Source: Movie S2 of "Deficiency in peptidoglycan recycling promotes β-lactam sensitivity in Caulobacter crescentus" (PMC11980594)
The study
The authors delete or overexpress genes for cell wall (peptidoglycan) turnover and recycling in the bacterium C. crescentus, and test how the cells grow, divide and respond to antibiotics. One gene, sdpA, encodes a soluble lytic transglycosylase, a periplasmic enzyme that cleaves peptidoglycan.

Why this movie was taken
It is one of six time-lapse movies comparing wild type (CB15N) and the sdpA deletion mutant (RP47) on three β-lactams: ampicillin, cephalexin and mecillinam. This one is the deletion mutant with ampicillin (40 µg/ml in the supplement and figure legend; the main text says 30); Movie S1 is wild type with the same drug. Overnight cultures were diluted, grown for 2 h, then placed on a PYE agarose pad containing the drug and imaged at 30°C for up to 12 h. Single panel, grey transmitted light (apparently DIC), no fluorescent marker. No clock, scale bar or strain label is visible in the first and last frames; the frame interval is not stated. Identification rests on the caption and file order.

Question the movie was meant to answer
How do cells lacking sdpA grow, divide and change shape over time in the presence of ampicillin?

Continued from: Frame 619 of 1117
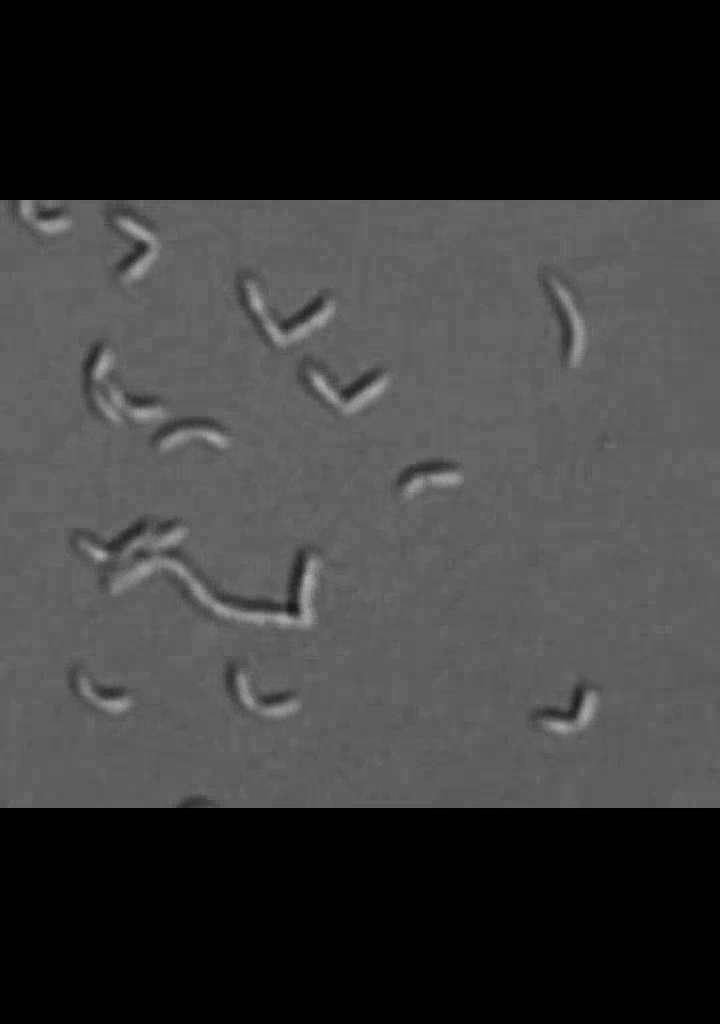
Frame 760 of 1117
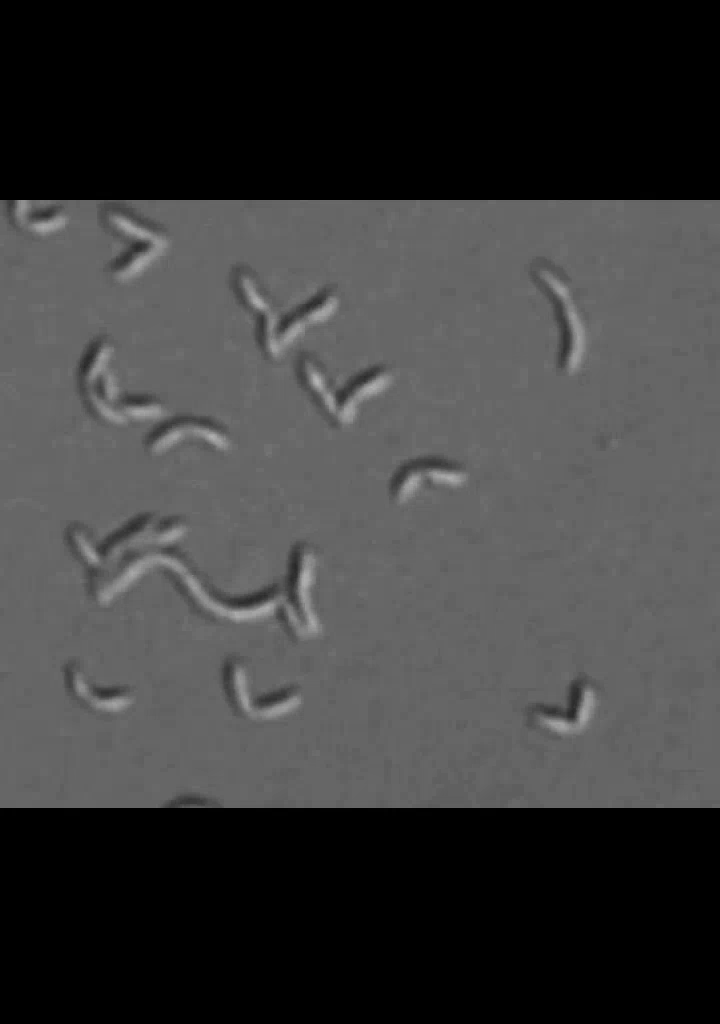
The mutant cells keep inserting wall, and bends that looked like hinges now look more like division sites. At the filament's corner, the two arms lie almost side by side near the tip, with a line between them; each bends outward a short way back, so the V gradually becomes a narrow Y. The largest chevron changes similarly, and the one beside it begins to.

New wall probably forms on both sides of the septal site, pushing two new poles outward while they stay together. A thin envelope link, or sister poles held against each other by agarose, would explain why the tips have not slid apart as in the first division. A branch growing from an undivided corner remains possible.

This strengthens the division reading I had weakened, though separation is unproven. Other cells gain roughly 5 to 15%, perhaps over 90 minutes, and the smooth arc stays smooth. None bulges or lyses, so wall synthesis still keeps pace with cutting in ampicillin.

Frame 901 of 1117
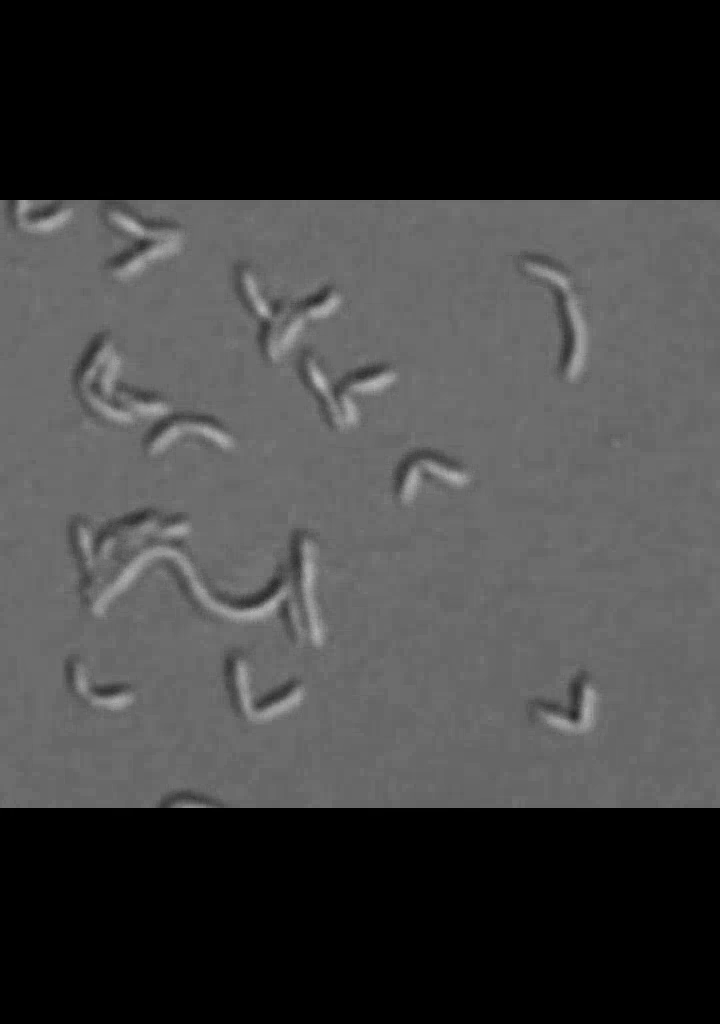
The mutant cells keep building wall, and the division reading grows stronger. At the filament's corner, the upright arm gradually straightens into a rod running to its own tip, about 20 to 30% longer than before, while the filament's bent end lies beside it and the gap between their tips widens. Two sisters elongating from a finished or nearly finished septum explain this better than a branch, which should share one base. The folded cell beside the filament's opposite pole behaves alike: one arm stands as a rod along that pole while the other curves away, with a gap opening between them. The Y-shaped chevrons lengthen likewise, and the one beside the largest now shows two tips. Sister cells may therefore divide but stay pressed together, perhaps because the last wall links are cut slowly.

An isolated long crescent gradually gains a kink about a third of the way from one end, probably an early, off-centre division site, though uneven wall growth also fits. The smooth arc barely lengthens, so cells differ in growth. None clearly bulges or lyses; ampicillin still leaves septal synthesis working, and SdpA is apparently not essential for it. How completely the sisters separate remains uncertain.

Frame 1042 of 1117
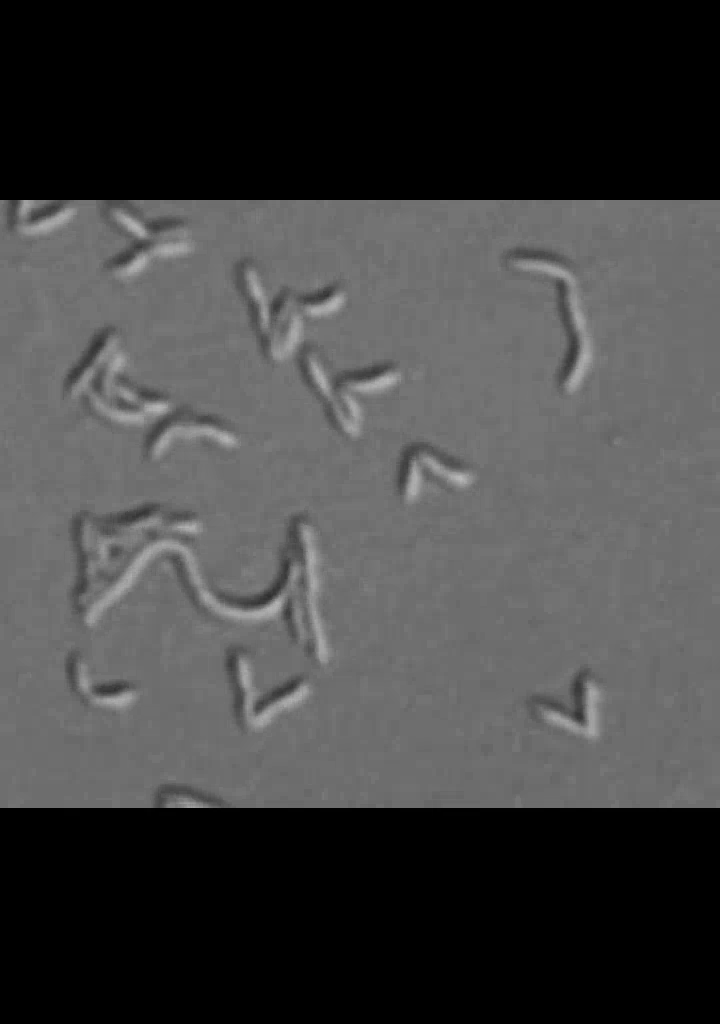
Cells without SdpA can now be seen finishing divisions in ampicillin. The outer member of the overlapping angled pair, until now one bent body, resolves into two: its upper half straightens, and about midway through the interval its end pushes out past the lower half, then keeps extending. Sliding past like this needs two separate poles, not a branch or a simple bend. The Y-shaped chevron nearest the field's edge likewise opens at its joined end into two tips, nearly forming an X.

The isolated crescent's off-centre kink sharpens gradually to about a right angle, while its longer arm gains a shallower second bend. The arc that had stayed smooth now develops a kink too, so it was probably delayed rather than exempt. These are probably later division sites, but uneven wall growth remains possible.

The filament's rod-like daughter lengthens by roughly 25%, other cells less. With no clear bulging or lysis, wall synthesis and cutting remain balanced; remaining hydrolases probably separate sisters, though many still touch.

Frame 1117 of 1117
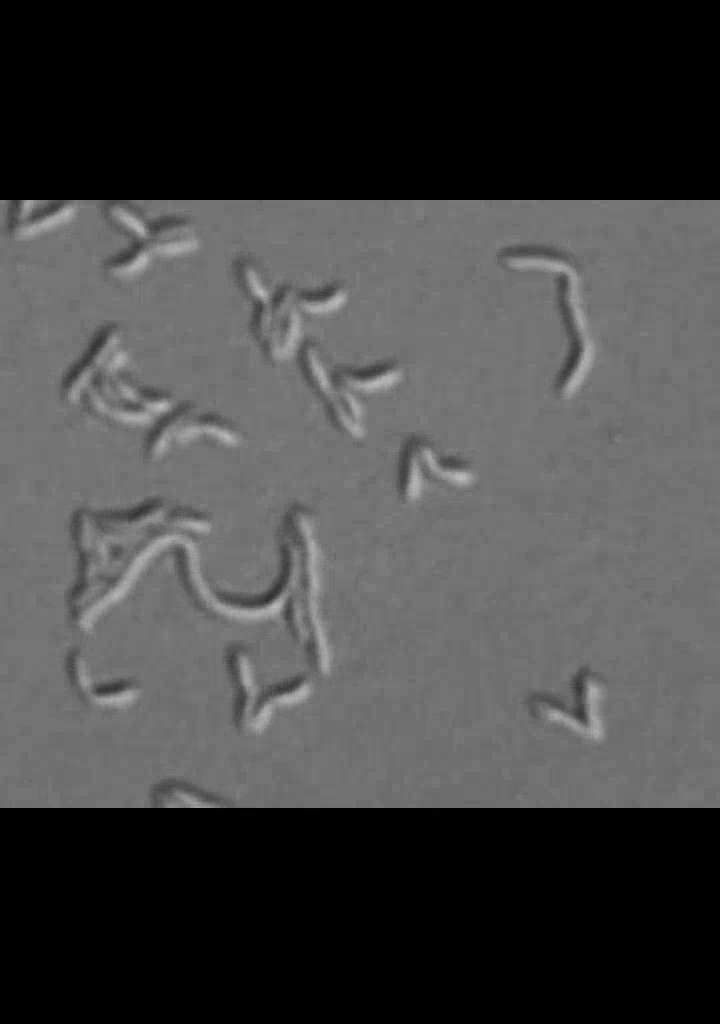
The mutant cells keep adding wall and dividing, slowly, to the end of the movie. The chevron below the filament gradually turns from a V into a Y, its arms meeting side by side near the tip. The arc's recent kink does likewise: one arm's tip now pushes out past the other, while that other arm bends away. The shortest crescent of the early frames, already folded sharply, bends one arm outward in the same way. All three repeat the sequence that ended in separate poles elsewhere, so these kinks are probably division sites where sisters elongate before fully parting.

The filament's rod-like daughter gains about 15% and starts to bend midway. One long arm of the large Y-shaped chevron also kinks, perhaps a second division cycle, though confinement or uneven wall growth could bend them too. The filament's upper bend tightens as it grows between its neighbours.

Cells still do not clearly bulge or lyse. Without SdpA, they tolerate ampicillin here, probably helped by BlaA and other hydrolases. In the wild-type movie with the same drug, cells also lengthen slowly, fold and form Y shapes, so losing SdpA is not needed for this behaviour; separating drug from pad needs drug-free cells.

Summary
The wall must be extended, split at septa and held against turgor while ampicillin inhibits PBP crosslinking. Here *Caulobacter* without SdpA kept this balance. All times assume the frames evenly span 12 h. Over the first 40 min or so (frames 1–64), the crescents lengthened only slightly. The pre-existing filament then divided off-centre, its segment pivoting by about 3.6 h (frame 340) and clearly separate by 5.2 h (frame 481). Crescents folded near midcell into V shapes. From about 7.5 h (near frame 700), several became Y shapes, with arms side by side at the joined end, as if new poles were growing while sisters stayed together. Some had clearly separate poles by 11.2 h (frame 1042), while others were still kinking at 12 h. I saw no clear bulging or lysis, though crowded clusters hide some outlines. Caulobacter's chromosomal β-lactamase (PMC10754441) and remaining hydrolases probably help, but neither is measured here.

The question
On ampicillin, cells identified by the caption as the *sdpA* mutant grow, bend sharply and divide, without clear wall failure. Frames 1, 340, 760 and 1117 show elongation and the crescent-to-V-to-Y change; frames 340–481 show the filament's division, and 901–1042 support further separations. Thus the mutation does not abolish growth or division under this drug. Wild type in Movie S1 does much the same: a crescent folds to a V by about frame 617 of 1133, a Y by 801 and nearly an X by 961, and the few traced cells end about 1.4 to 3.2 times their starting length, against about 1.9 to 3.5 times here. Folding, slow growth and lingering contact therefore do not need SdpA loss. One movie per strain, with few cells and unknown timing, cannot exclude a modest difference, and separating drug from pad needs both strains without ampicillin.

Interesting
1. Sister poles grow while pressed together. Many folds become Y shapes (frames 700–1117), and wild-type cells do this too. Septation may outpace separation of the last wall or outer membrane. I am moderately sure of division, less of a lasting link. Fluorescent D-amino acids, membrane dye and cytoplasmic photobleaching, with *sdpA* complementation, would separate these from branching.

2. Growth varies and may speed up. By outline tracing, the isolated crescent ends about 3.5 times its starting length, most other separate crescents about 2.5 to 3 times, counting both arms, and the slowest just under double. The isolated crescent gained about 30% by frame 340 and grew roughly 2.6-fold after it. Clearing of drug by β-lactamase, or uneven adaptation, could explain this. Confidence is moderate for variation, low for cause. Calibrated single-cell tracking with fresh drug flow and a β-lactamase-deficient strain would test it.

3. Curvature is lost or reversed. Many arms become fairly straight, and the filament becomes S-shaped. Crescentin may be disrupted, or growth against neighbours may buckle cells. I am sure of the shapes, unsure of the cause. Tagged crescentin in confined and unconfined cells would help.

